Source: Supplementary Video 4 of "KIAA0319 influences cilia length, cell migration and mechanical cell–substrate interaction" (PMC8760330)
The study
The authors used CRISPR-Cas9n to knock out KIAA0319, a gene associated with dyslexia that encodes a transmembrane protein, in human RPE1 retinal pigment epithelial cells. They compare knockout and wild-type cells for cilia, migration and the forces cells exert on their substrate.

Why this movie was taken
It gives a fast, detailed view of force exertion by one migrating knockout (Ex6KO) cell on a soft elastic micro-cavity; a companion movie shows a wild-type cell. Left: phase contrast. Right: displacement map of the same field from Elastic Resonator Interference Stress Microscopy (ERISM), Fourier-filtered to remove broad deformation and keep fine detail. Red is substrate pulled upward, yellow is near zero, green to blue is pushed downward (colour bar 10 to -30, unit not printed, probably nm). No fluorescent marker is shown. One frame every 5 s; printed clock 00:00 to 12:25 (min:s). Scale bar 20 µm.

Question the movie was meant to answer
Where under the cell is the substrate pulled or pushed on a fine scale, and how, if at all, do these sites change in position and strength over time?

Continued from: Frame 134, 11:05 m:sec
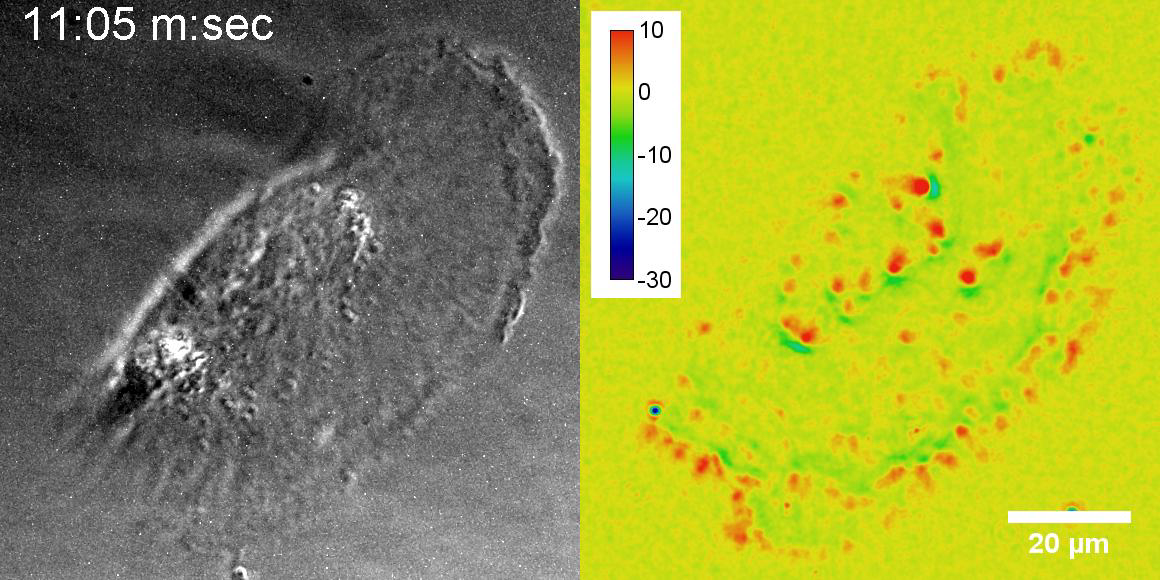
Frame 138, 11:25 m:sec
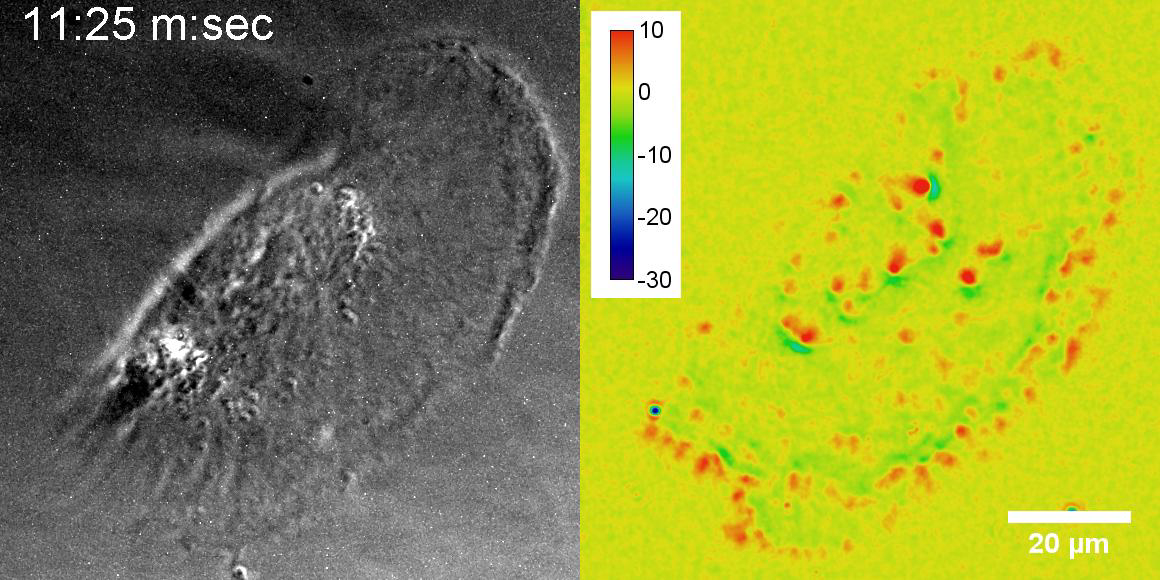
The cell extends its folding front down the leading flank while smoothing the fold itself, a quick remodelling of the actin-rich edge without a matching change in force beneath it. The short, sharp crest at the front's lower end loses its height and contrast, and between about 11:15 and 11:20 it lengthens roughly 3 µm farther along the flank into a narrow ridge. The jagged rim above smooths and runs more continuously into it, with a thin, pale margin showing outside by 11:20. Probably the raised membrane is settling or unfolding while actin assembly starts at the neighbouring edge. The outward gain is at most about a micrometre, so activity travels along the margin more than the cell advances.

The sites beneath the flank barely respond: the single remaining push near the upper tip persists with little change, and no new push follows the lengthening ridge. The flank pulls and body grips hold their places. At the narrow end, by contrast, retraction continues: the strong pull slides about 0.3 µm in these 20 s, and the one beside it slides and weakens by roughly a fifth, probably losing its hold.

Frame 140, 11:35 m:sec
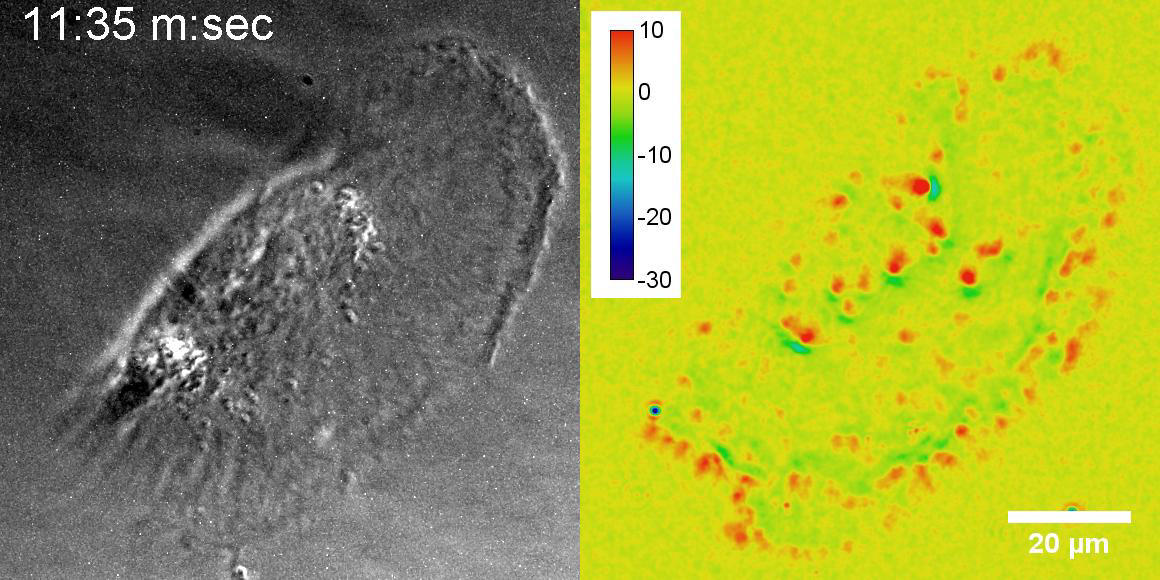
The cell lets the last distinct push near its upper tip fall toward background while its folding front creeps on. The small push there is still present at 11:30 but is hard to find by 11:35, although weak pulls around it remain. Either a young adhesion has lost tension or a small actin protrusion has stopped pressing, completing the unloading that began around 09:20. Fading over one or two frames cannot show which, or whether the site will reload.

At the leading flank, the narrow ridge sharpens at its lower end and lengthens by roughly 1 µm, slower than its jump just before 11:20. The rim above becomes brighter and more broken without clear outward gain. Actin is probably still reshaping the folds, and the loss of the push under a persisting rim again argues against ruffle pressure as its main source.

The body grips stay in place. The narrow-end pulls shift by only 0.1 to 0.2 µm in these 10 s, in line with the continuing slow retraction of the rear.

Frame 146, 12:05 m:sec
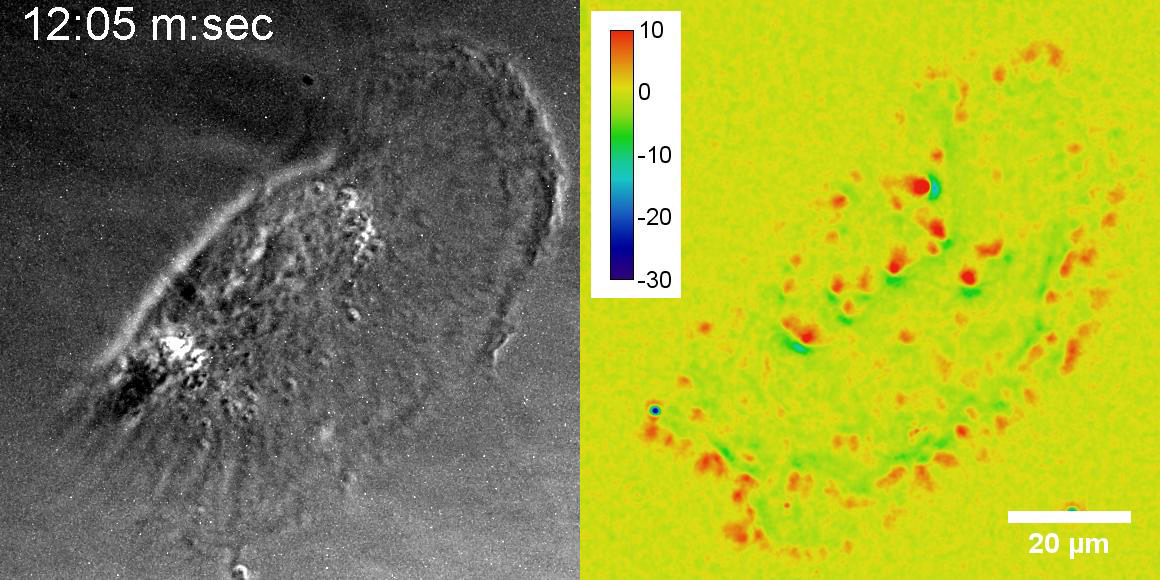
The cell flattens part of its folded leading flank and then raises a new fold at the front's lower end, so ruffling continues as local cycles of actin assembly and collapse. The narrow ridge there loses contrast from about 11:45 and is faint by 11:50. A short, sharp crest then rises at its lower tip by 12:00 and persists at 12:05, leaving a weaker, broken stretch between it and the thicker upper rim. The front gains little or no length, and the edge does not clearly advance.

The sites near the upper tip stay unloaded: no distinct push returns there in these 30 s, so the loss at 11:35 was not a brief flicker. No new push of comparable depth forms beneath the new crest either.

At the rear, retraction goes on. The strong narrow-end pull slides about 0.5 µm inward, and its neighbour loses over a third of its lift as it moves, probably releasing. The vesicle cluster shifts about 0.4 µm the same way. The body grips keep their places and strengths, so the rear is being drawn toward a body that remains anchored.

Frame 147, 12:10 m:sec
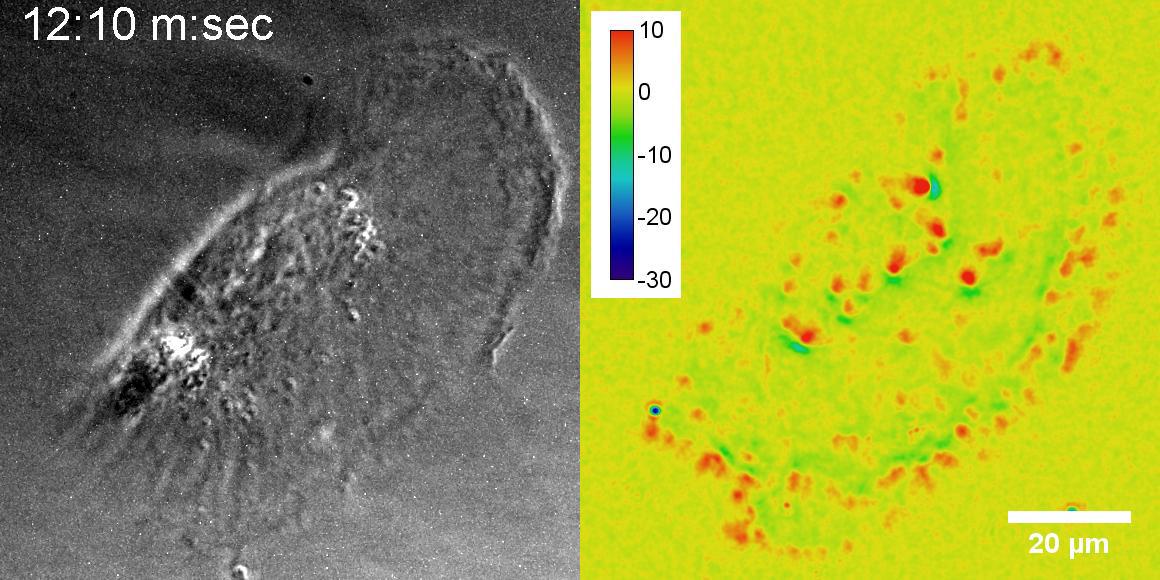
The cell holds its grip over these 5 s, and the only likely change is at the lower end of its leading-flank front, where the newly raised fold sharpens. The short crest there becomes straighter and more contrasted, and its upper end reaches slightly less than 1 µm back toward the thicker rim, while its lower tip stays put. Actin assembly is probably still lifting membrane along the stretch that had flattened, so the fold is filling in behind the front instead of travelling farther down the flank. The edge does not advance.

The adhesions show no matching response. No distinct push forms beneath the sharper crest or returns near the upper tip, and the pulls along both margins keep their places, with strength changes no larger than flicker. The paired body grips persist, consistent with steady myosin tension. Vesicles change shape slightly without clear displacement. At the rear's pace of about 1 µm per minute, 5 s would move them only about 0.1 µm, so this interval cannot show whether retraction has paused.

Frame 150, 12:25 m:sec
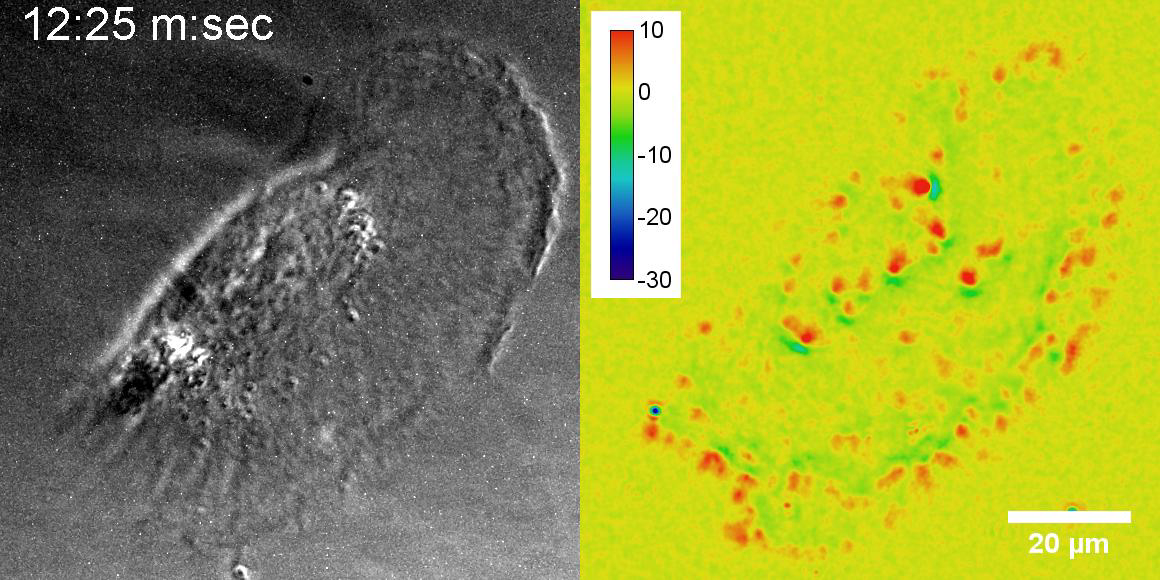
The cell ends the movie by raising a heavier fold along its leading flank, refilling much of the stretch that had flattened before 12:05. The thick upper rim sharpens from about 12:20 and by 12:25 reaches several micrometres farther down the flank, ending abruptly. The crest below it also lengthens back toward the rim, leaving a short step between two overlapping folds. Actin is probably assembling at both sites, lifting membrane rather than advancing the edge, which gains no clear ground.

Inside this flank, a small pull becomes more distinct and a weak push deepens slightly beside the existing pulls, a change that barely exceeds flicker, and the upper tip stays unloaded. The body grips have moved by less than 2 µm since the start, and their pushes are deeper by half or more. The narrow end has retracted: its strong pull lies about 6 µm, and the vesicle cluster about 5 µm, inward of where they began, and the long smooth side has shortened there. Over 12 minutes, this knockout cell has therefore combined stable grips beneath its body with fluctuating pushes behind an edge that advanced about 6 µm, and a rear that began to follow.

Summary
This KIAA0319-knockout RPE1 cell slowly advances its front and draws in its rear over grips that stay almost fixed beneath its body. Those grips are probably integrin adhesions tensioned by myosin, tilting the substrate up at one end and down at the other. Each main pull-push pair moves less than 2 µm, and the pushes measured deepen by half or more from 00:00 to 12:25.

Actin-rich folds form repeatedly at the upper leading edge and travel inward at about 4 to 5 µm per minute. The edge still gains about 6 µm, mostly by steady advance before 10:15, with one local burst of about 2 µm (06:30 to 06:50). Pushes behind it appear weakly from 02:00, strengthen from 04:00, rise and fall at fixed neighbouring sites, weaken from 09:20 and are nearly gone by 11:35, while ruffling continues.

At the narrow end, the strong pull slides about 6 µm inward, speeding up to about 1 µm per minute after 08:55, and the vesicle cluster follows by about 5 µm. The cavity defects stay fixed, so this is not drift. Along the lower margin, pushes spread and pulls strengthen throughout.

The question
The movie answers this well for position and partly for strength. Small pulls line the lamellar margin, strong pull-push pairs sit beneath the body, and others cluster at the narrow end. Body pairs are stable, their pull and push strengthening together. Upper-flank pushes change within tens of seconds, reaching about -10 on the colour bar (06:00 to 06:40, 07:20, 08:40), then vanish. Narrow-end sites slide inward, and the outer ones weaken or disappear.

What makes the upper-flank pushes is unresolved. The lowest one often strengthens with the pull outside it, as a tilting adhesion would; the deeper ones are ringed by pulls without a partner, which also fits actin-rich protrusions pressing down. The legends of the paper's companion movies describe such vertical forces in both wild-type and knockout cells. The wild-type companion cell shows deeper pushes (about -20 to -28) that also fluctuate, so shifting pushes are not unique to the knockout. Adhesions are unlabelled, strong pulls saturate the scale, filtering removes broad forces, and one cell per genotype cannot reveal the gene's effect.

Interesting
1. The strong narrow-end pull can be followed from frame to frame for about 6 µm without a jump, mostly without losing strength. This favours adhesions sliding or treadmilling under tension over replacement at distant sites. I am sure of the displacement, moderately sure of the mechanism. Imaging paxillin-GFP during ERISM would test it.

2. Ruffles persist after the pushes behind them fade, and lower-flank ruffles form without comparable pushes, so folding and substrate loading are probably controlled separately. Labelled actin and vinculin would show whether the pushes sit under actin-rich cores or at the inner ends of adhesions. Mild myosin inhibition should weaken the latter first.

3. At first the outermost upper-flank pulls lie close to the cell edge; by 12:25 the edge extends about 4 µm beyond them. The new lamella may have few loaded adhesions, perhaps explaining why it folds so readily. I am moderately sure of the gap, less of its cause. ERISM with labelled paxillin in several wild-type, knockout and rescued cells would test this and whether KIAA0319 matters.

